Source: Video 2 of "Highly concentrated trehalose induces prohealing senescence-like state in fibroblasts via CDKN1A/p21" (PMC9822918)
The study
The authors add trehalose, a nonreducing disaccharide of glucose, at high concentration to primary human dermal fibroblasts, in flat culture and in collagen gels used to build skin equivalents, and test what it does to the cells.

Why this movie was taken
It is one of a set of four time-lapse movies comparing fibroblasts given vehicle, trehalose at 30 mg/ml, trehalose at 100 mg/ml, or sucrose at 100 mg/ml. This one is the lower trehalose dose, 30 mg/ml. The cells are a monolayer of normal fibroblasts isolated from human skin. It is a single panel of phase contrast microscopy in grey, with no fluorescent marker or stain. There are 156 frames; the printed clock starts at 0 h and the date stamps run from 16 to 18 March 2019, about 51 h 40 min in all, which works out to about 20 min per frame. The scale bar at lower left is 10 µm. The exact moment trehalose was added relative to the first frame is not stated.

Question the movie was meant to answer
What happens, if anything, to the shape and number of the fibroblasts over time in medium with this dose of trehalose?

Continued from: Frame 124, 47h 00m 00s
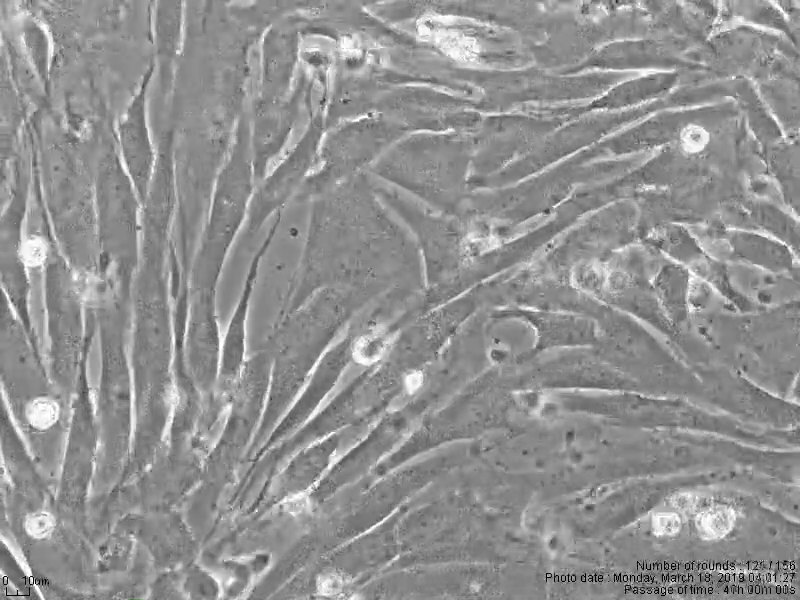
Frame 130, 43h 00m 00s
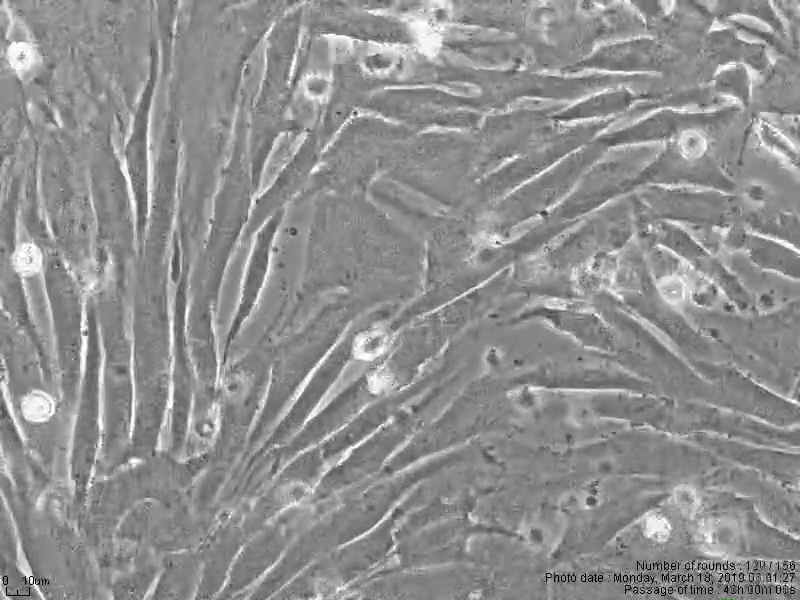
A fibroblast in the lower bundle divides beside a cell that has just collapsed. A spread spindle draws in at about 41h, is a large, dim sphere with a dark chromosome mass at 41h 20m, and is two daughters 20 minutes later; both have flattened among their neighbours by 42h. Healthy mitosis next to a ragged remnant shows that damage stays confined to single cells.

Elsewhere membrane failure probably finishes off several cells over about two hours. The lowest sphere along the left bundle dims to a granular ghost between successive frames, and one of the two refractile lower-right cells turns fuzzy near 43h; both fit lysis without division. At centre-right the clear area persists and spreads along its neighbours' edges while the dark granular body stays put beside it, more like bared substrate than a sac about to burst.

New cells also enter the dying course. At upper left, a cell contracts into a small, brilliant sphere by about 42h and has not divided an hour later. In the upper centre, a ragged body rounds up, and another curls its margins near the upper right. Most bundled spindles remain spread, so loss is still cell by cell.

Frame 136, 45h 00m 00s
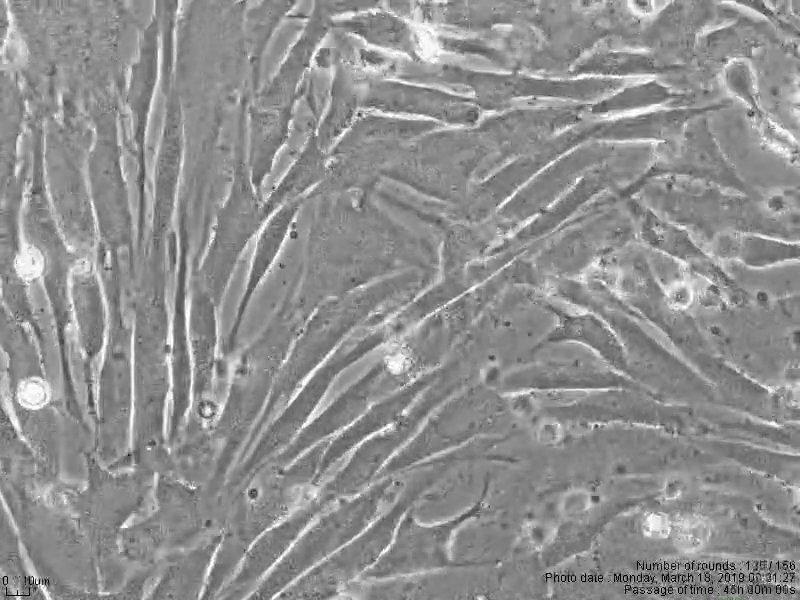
Several fibroblasts that had rounded hours earlier are probably reaching lysis or lifting off, and none visibly divides. The upper-right sphere, undivided for about five hours, dims at 43h 20m and is gone 20 minutes later without a clear remnant, so detachment is as likely as rupture. The large ringed cell in the centre keeps its halo to about 44h, elongates, then fades over about an hour, leaving only its lumpy companion while spindles occupy the site. Late respreading could also explain that fading. At upper left, a sphere starts dimming near 44h 20m and ends as a fuzzy patch.

At upper right, the cell that was curling its margins draws into a dull bulb on a granular tail, making early mitosis less likely. In the left bundle, two spheres stay bright, so refractility can last many hours before failure. Spindle tips at the bundle's lower end become ragged beside a gap, suggesting weakening local adhesion, but most spindles remain attached and aligned.

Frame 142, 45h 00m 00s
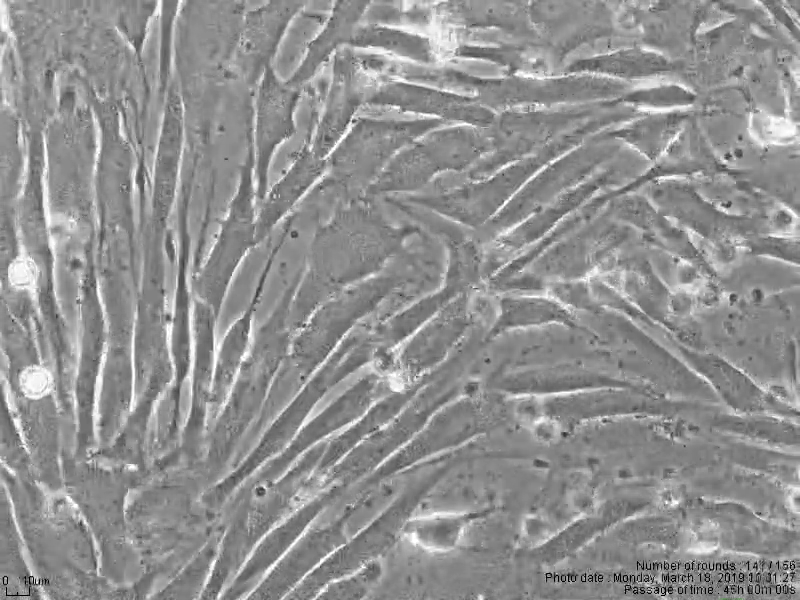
Several long-compromised fibroblasts are probably losing membrane integrity over about two hours (frame spacing puts this near 47 h). At lower right, the last bright refractile cell and its fuzzy neighbour both fade to granular patches within one frame, about 40 minutes in, as expected if cytoplasm leaks out. In the left bundle, a small ringed knob gives way to a larger pale, rounded body within 20 minutes, then blurs into a granular smear, consistent with swelling followed by lysis.

New contraction continues. The upper-right bulb and its tail gather over about an hour into a bright, ragged mass, favouring death over mitosis. Near the bottom, a flat, crescent-edged cell shrinks into a dark body with bright margins; its fate is open.

The two left spheres stay bright and undivided. The left bundle's spindles remain long and parallel despite their ragged lower ends, so the weakening adhesion I suggested has not spread. Most survivors remain attached and reposition among the remnants, without clear replacement by division.

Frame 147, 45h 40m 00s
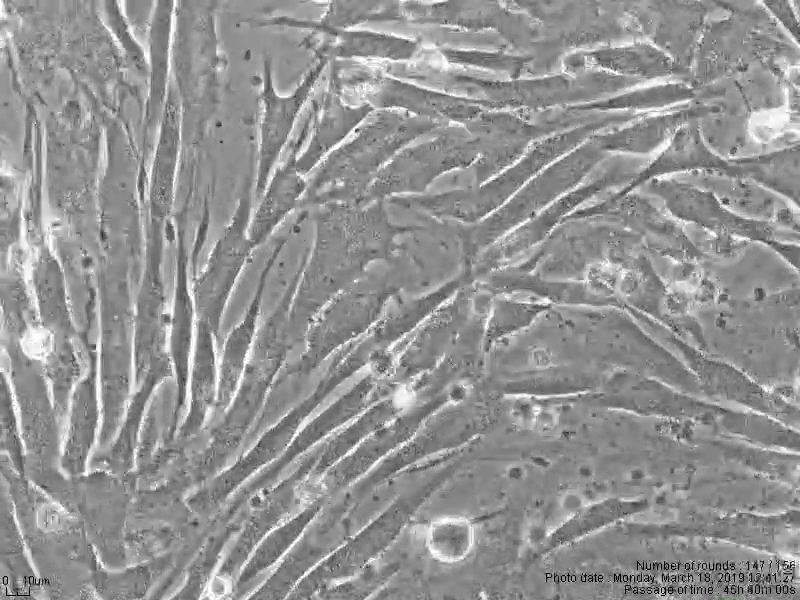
One fibroblast near the bottom now rounds cleanly, while an older rounded cell probably loses its membrane, over about 100 minutes (frame spacing puts this near 48h 40m). The cell that had shrunk into a dark body with bright margins becomes a large, smooth, haloed sphere within about 40 minutes, then holds that form for an hour. Its smooth outline and size resemble the mitotic cells, so it remains a division candidate. However, those cells showed two daughters 20 to 40 minutes after rounding, and this one shows neither a chromosome plate nor a furrow, so it may be delayed in mitosis, detached or swollen.

In the left bundle, the upper sphere turns fuzzy, then loses its halo within a single frame and leaves a granular patch, consistent with lysis after many undivided hours. Its lower companion stays bright and shifts toward it along the bundle. A neighbouring spindle's margin becomes ragged, possibly starting to retract.

At centre-right, granular vesicles cluster more tightly, and a new bright body appears at the bottom edge, its fate open. The upper-right mass does not respread. Most spindles remain attached and aligned.

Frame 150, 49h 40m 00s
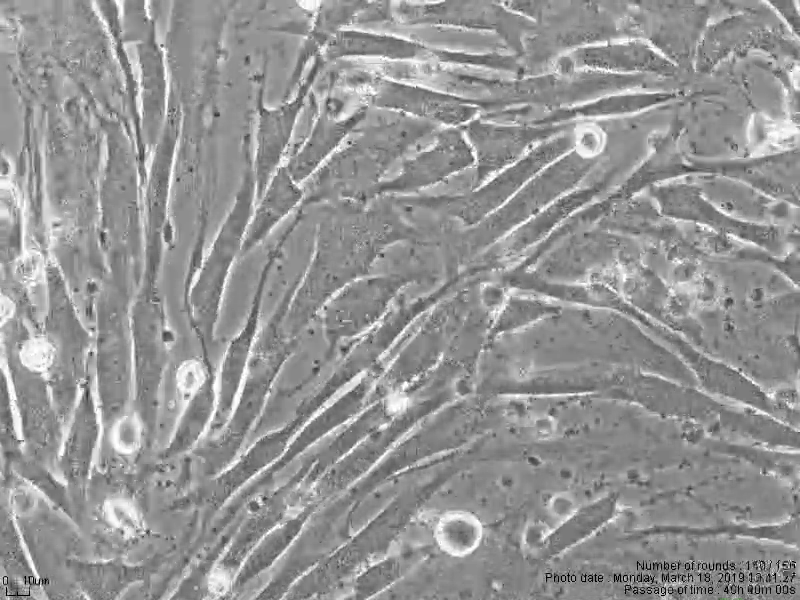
Fibroblasts at the lower end of the left bundle are letting go of the substrate almost together, three neighbours within an hour. One spindle turns bright and ragged within a frame, then becomes a ringed oval that keeps a tapering tail. The next pulls into a smooth, haloed oval below a thin strand, probably a retraction fibre or a neighbour's edge. The third, flat in the gap below, curls its margins and crumples into a bright mass in about 40 minutes. Actomyosin contraction against failing focal adhesions would produce this; the crumpled cell leans toward death, while mitosis remains possible for the smooth oval. This revives the local adhesion loss I had withdrawn.

A haloed sphere also appears at upper right within one frame, by rounding or drifting in. The large sphere near the bottom has stayed round for about two hours without a furrow, weakening my mitosis reading. Most other spindles remain spread, so loss is accelerating locally; its cause remains unresolved.

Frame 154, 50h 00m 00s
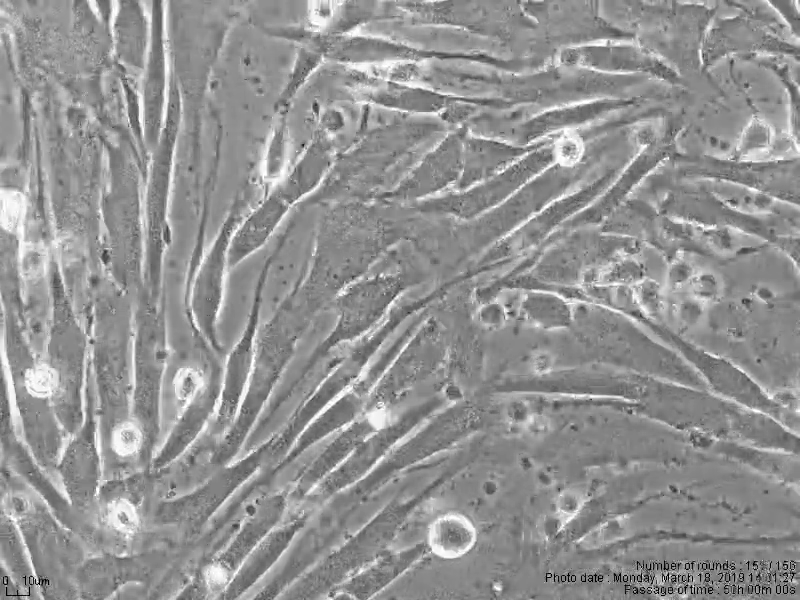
The three fibroblasts that let go at the lower end of the left bundle stay rounded without dividing or respreading over about 80 minutes (frame spacing puts this near 51 h). The smooth oval shrinks into a smaller, mottled sphere, so my mitosis option for it weakens. The crumpled cell tightens into a ringed body, while the third keeps its tapering tail, probably still anchored by residual adhesions.

Older casualties fail further. The upper-right ragged mass loses its brightness over one or two frames, leaving a pale outline, and a ringed body in the left bundle fades to a smear in the last 20 minutes; both suggest lysis, though focus could contribute. At centre-right, the granular cluster resolves into separate vesicles.

Above the bundle, a long spindle abruptly acquires a bright, blunt end as its process pulls back, either tail retraction during migration or early detachment. The large sphere near the bottom, round for over three hours, makes ordinary mitosis unlikely. Most other spindles remain aligned.

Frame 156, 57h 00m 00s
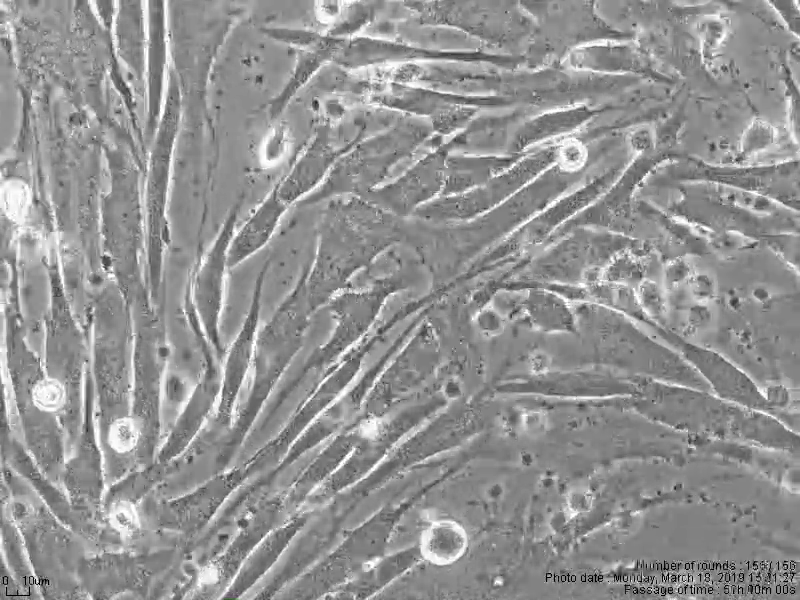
The fibroblast sheet ends the recording still losing cells one at a time, without clear replacement by division (frame spacing puts this near 51h 40m). In the left bundle, the detached cell with the tapering tail loses its bright ring within 20 minutes, leaving a dim granular core in a pale surround that fades further. This fits membrane failure and swelling, though late respreading would also lower refractility.

Above it, the spindle's bright blunt end contracts into a hooked, haloed oval, favouring early detachment over the tail retraction I offered. At the upper right corner, a curved, spread cell pulls into a bright, ragged body in the last 20 minutes, too recently to assign a fate. The large sphere near the bottom stays undivided.

Most spindles remain attached, long and aligned, with no general shrinkage or vacuolation. The cells keep fibroblast shape as late loss accumulates; attributing that loss to trehalose requires the vehicle movie.

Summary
Dermal fibroblasts hold the substrate through focal adhesions and actin stress fibres, and crawling and contact guidance let them fill gaps and line up with neighbours. Here a nearly confluent mix of spindles and broad, granular cells first proliferates. At least 17 cells visibly divide by 20h, each a large, dim sphere that splits within one or two frames, several after showing a chromosome plate. The large gap closes by about 6h 40m, and by 20h most cells lie in narrower bundles.

From 18h, and clearly from 20h 40m to 23h, other cells contract into small, brilliant or ragged bodies, stay undivided for hours, then dim or scatter as granules, which fits apoptosis followed by secondary necrosis. Division and death overlap: four cells divide between 22h and 25h 20m, one at 28h 40m, and four more between 39h and 41h 40m. I see none in the last ten hours. Near 49h three neighbours release almost together. At the end (about 51h 40m by date stamp; the label's 57h is a misreading), most spindles remain attached.

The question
On shape, surviving cells keep fibroblast form and become narrower within bundles, without general shrinkage or vacuolation. Alignment across the field does not rise lastingly: local order is about 0.70 at the start and 0.71 at the end. In the vehicle movie the cells become slender, uniformly parallel spindles, and the same measure climbs from 0.74 to 0.97. On number, division adds cells over the first day and persists until about 41h 40m, while death removes them increasingly from about 23h. I could not count attached cells, so net change is unknown.

Vehicle cells also round up and die, but fewer and later: 11 compact bright bodies against 1 to 3 between about 31h 40m and 35h, converging to 10 against 7 at the end. Some loss therefore belongs to crowded culture, and the earlier excess fits added stress at this dose, though each condition is one field. Trehalose at 100 mg/ml acts far more strongly: the sheet breaks into islands within hours, then survivors respread as broad, granular, poorly aligned cells. Sucrose at 100 mg/ml, its near osmotic match, leaves mostly shrunken, detached remnants, so osmotic load alone may not explain what trehalose does. The low dose shows neither extreme.

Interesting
1. Two kinds of rounding separate by size, brightness and time. Mitotic cells are large and dim and split within 20 to 40 minutes; the others are mostly small, brilliant and undivided for hours. I am confident of the distinction. The large sphere near the bottom, round for four hours without a plate or furrow, fits neither and could be arrested in mitosis or detached but intact. Live DNA dye with a caspase-3/7 reporter would settle it.

2. Three neighbours let go within an hour where the left bundle meets the diagonal one. In epithelial sheets, cell extrusion correlates with topological defects in alignment, where stress concentrates [PMC10112887]; or one dying cell may weaken the next. Confidence is low, from one cluster. Mapping deaths against alignment and traction, with and without ROCK inhibition, would test it.

3. Division stops being visible about ten hours before the end, while deaths continue. Contact inhibition, nutrient depletion or a trehalose-induced cell-cycle arrest could each do this, and confidence is moderate because one field holds few divisions. EdU labelling with p21 staining in vehicle and trehalose cultures at matched density, with and without fresh medium, would separate them.

